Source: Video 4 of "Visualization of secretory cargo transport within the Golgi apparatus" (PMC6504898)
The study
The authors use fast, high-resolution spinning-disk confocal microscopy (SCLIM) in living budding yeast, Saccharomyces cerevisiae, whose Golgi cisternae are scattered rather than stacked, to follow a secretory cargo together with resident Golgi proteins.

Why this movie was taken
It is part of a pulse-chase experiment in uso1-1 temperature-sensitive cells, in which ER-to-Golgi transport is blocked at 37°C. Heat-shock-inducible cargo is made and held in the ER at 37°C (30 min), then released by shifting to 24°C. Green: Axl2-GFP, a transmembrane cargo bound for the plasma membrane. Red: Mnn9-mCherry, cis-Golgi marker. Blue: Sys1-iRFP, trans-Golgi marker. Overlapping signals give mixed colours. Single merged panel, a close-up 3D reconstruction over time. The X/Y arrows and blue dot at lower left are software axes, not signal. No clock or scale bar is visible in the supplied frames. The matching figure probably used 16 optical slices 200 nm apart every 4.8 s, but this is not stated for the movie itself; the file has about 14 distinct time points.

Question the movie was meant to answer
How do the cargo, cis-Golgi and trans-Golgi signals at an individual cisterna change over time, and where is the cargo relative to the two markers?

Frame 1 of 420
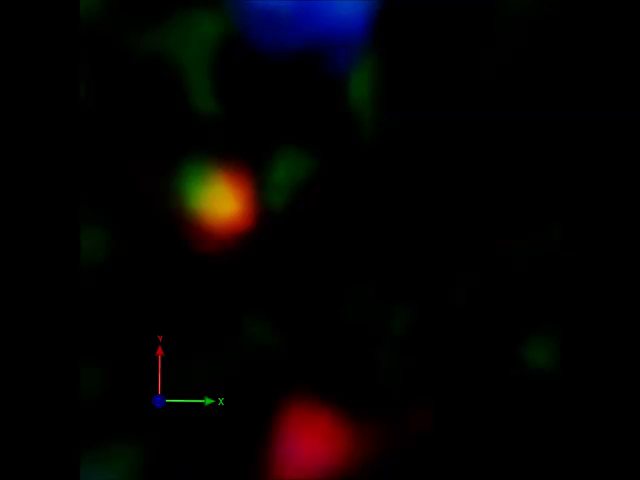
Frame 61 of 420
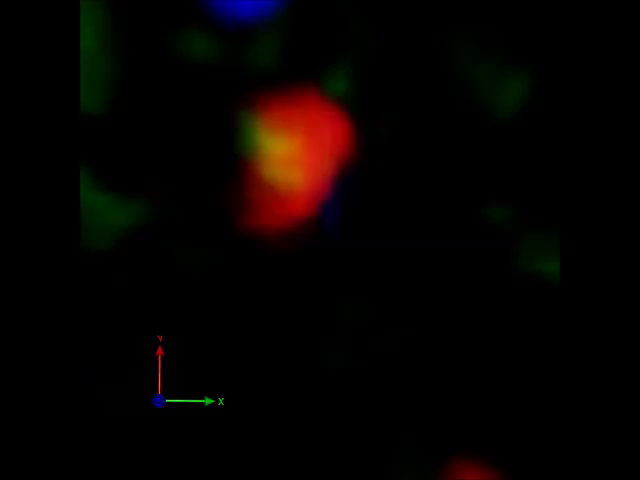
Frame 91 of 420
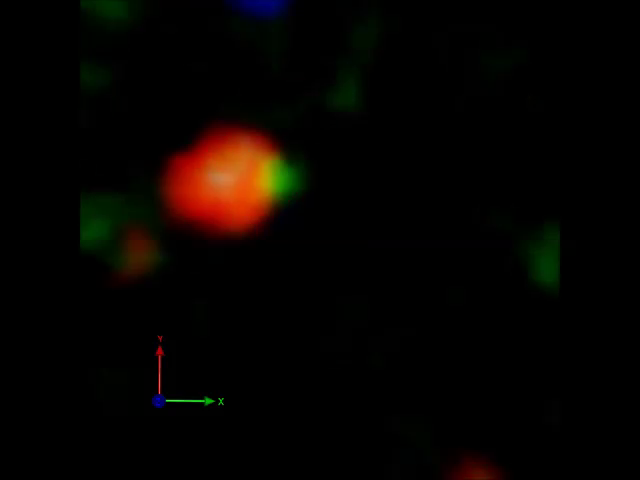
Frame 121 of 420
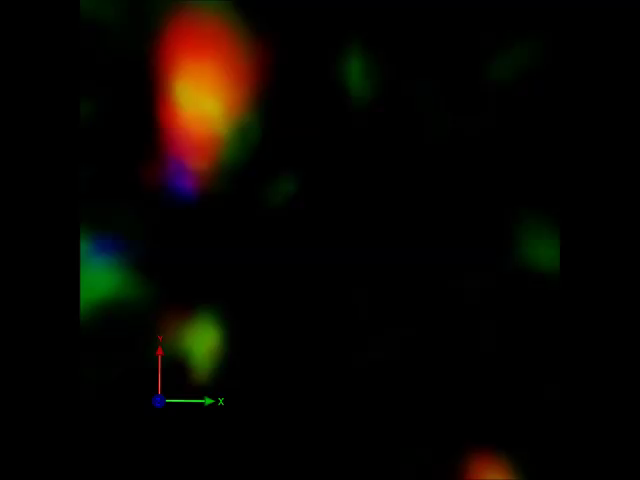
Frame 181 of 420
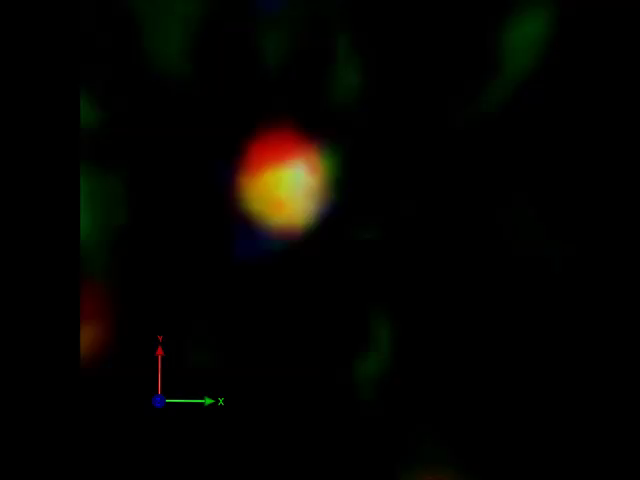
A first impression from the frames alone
A fixed Axl2 site empties and refills repeatedly, with cis membrane beside it at several bright phases. Seen: the spot returns to nearly the same place whenever it is uncovered. It is faint at 1, bright at 34, bright at 91 against the cis cisterna, faint at 121 after the cisterna moves off, moderate at 157 and 211, fading at 246 and 271, barely detectable at 301, faint at 331 and bright again at 361, when a thin Mnn9 structure lies against it. The brightness is therefore not a steady decline from bleaching or pulse depletion. Known: yeast cis cisternae approach ER exit sites and can capture cargo there (PMC5810278). Inference: one ER exit site may concentrate Axl2 in bursts and serve successive early cisternae, with refilling several time steps after the first cisterna leaves. The slow fade from 211 to 301 has no visible contact, so it may empty by small carriers or by diffusion back into the ER. Without an ER or COPII marker the site's identity is open.

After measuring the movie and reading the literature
A flickering cargo spot beside passing Golgi membranes
In one yeast cell a tiny patch of cargo keeps reappearing at the same place and is brighter when early Golgi membrane is near, perhaps an exit point of the endoplasmic reticulum, but the pattern was found at only one site of fifteen and the last brightening may be cargo carried by a second Golgi piece.

Three tests this claim needs are missing or came out against it. No ER or COPII marker was imaged, raw stacks are not available, and the one other movie that could show a repeat does not (0 of 8 sites in Video 5).

Cargo leaves the endoplasmic reticulum (ER) at small exit sites before entering the Golgi. The first reader saw one small Axl2 spot that seemed to empty and refill as early Golgi membrane came and went.

The spot is there, once, in one cell. The file holds only 14 time points. In 10 of 11 usable ones a green peak lies within a few tens of pixels of the same place, far more often than shuffled spots would. Its brightness goes 47, 123, 163, 24, 75, 85, 42, 22, about 1, 29, 103. Summed signal agrees, and field-wide brightness does not explain it. It is brighter when Mnn9 is closer (rho -0.76, n=11), not when Sys1 is. At two time points it is a lobe or spur on the cis cisterna, also visible in Fig. 4B.

The meaning is unclear. The spot is about 100-200 nm wide in a deconvolved image, so contact is not securely resolved. Six other persistent cargo sites flicker about as much. Only this one follows Mnn9; corrected for choosing among seven, p is 0.087 with automatic positions, though 0.012 with hand-placed ones. Other cargo spots show no such relation in Video 4 and a weak opposite one in Video 5.

The last refill is the weakest. One step earlier, a cis element carrying cargo lies about 100 pixels away; then that patch is gone and a thin cis band lies under the bright spot. Such a move is no longer than the followed cisterna's own steps. The brightening may be cargo that this element carries.

My best reading, about 55%, is a persistent cargo-rich ER locus, plausibly an exit site, visited by cis cisternae: the known hug-and-kiss action, which the source paper reports for Video 5 and which was seen for ERGIC puncta with a Sec13 marker. In Arabidopsis one exit site can pass between Golgi stacks. I found no mention or plot of this spot in the passages, Figs 4, 5, S2 or S3. What would be new is only refilling between contacts, with n=1 and about 10% likely. Cause and mechanism are untested.

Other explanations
1. Ordinary flicker of a thin ER tubule or sheet edge: z movement, 200 nm slices, low photon count, deconvolution (about 30%). For: CV 0.52-1.07 at six other fixed sites; corrected p 0.087 and no Mnn9 relation over the other spots. Against: peaks above 100 exceed those sites except the edge patch at (92,227), which reaches 179; the Mnn9 relation here.
2. Several objects, in particular cargo carried in by a second cis element (about 30% for t12 alone; can hold together with the others). For: a red element near (224,266) at t10 has almost no cargo; at t11 a red-and-green element is at about (150-165,250); at t12 that patch is gone and a thin red band lies under the spot. The needed move, about 85-120 px, is like the followed cisterna's steps (75-113 px). Green there falls from ~109k to ~57k (second box includes part of the spot) while the spot gains ~52k. Against: the spot lands on the old site. That the two red-green patches are one element is inferred.
3. Blur or overlap from the cargo-filled cisterna at t3 and t5. For: they touch. Against: t1, t7, t12 are separate round peaks; without t3 and t5 rho -0.73; other spots near Mnn9 in Video 4 are not clearly brighter (median 36, n=9, against 27, n=95).
4. Fixed camera pixel or compression fault (<3%): position jitters 5-10 px, shape changes, signal goes to zero.
5. Bleaching or chase depletion alone: rejected; signal rises again at t12.

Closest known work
Nearest: PMC6504898 (source, opened by passages): same cargo and strain; cis-Golgi contacts ERES, takes Axl2, matures. Left as new: only the possible refilling of one site between contacts, n=1 and unproven. PMC5810278 (opened, first part; review): cis but not trans Golgi often approaches ERES, citing Kurokawa et al. 2014, which my searches did not return and I did not read. Matches the Mnn9-only relation; no cargo time course at one site. PMC10950332 (opened by passages): Grh1 ERGIC puncta approach Sec13-marked ERES, stay 2-3 s, leave; has the marker missing here; no refilling in the passages read. PMC7322076 (opened by passages, Arabidopsis): an ERES released by one Golgi stack and captured by another, nearest to one site serving two Golgi units; but those ERES move, and there is no cargo pulse. PMC8486111 (opened by passages): Mid2 and Gas1 loading into Sec13-marked ERES in sec31-1 yeast; progressive loading. PMC7390636 (opened by passages): cargo release from mammalian ERES; my refilling terms found nothing relevant.

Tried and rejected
Global gain or bleaching (ER mean unrelated to spot). Sharpening alone (sums vary). Trans membrane (rho -0.09). General brightening of spots near Mnn9 (Video 4 rho -0.07; Video 5 +0.17). Correction for seven sites (0.087 automatic). Circular shifts of distance gave -0.35 to +0.45 against -0.76, with gaps in the series ignored. A second example (none). Video 6 'site' was the axis, which also shows the detector finds a fixed object. Lag between contact and filling: not testable, hidden time points. A check returned nothing and was repeated as a check.

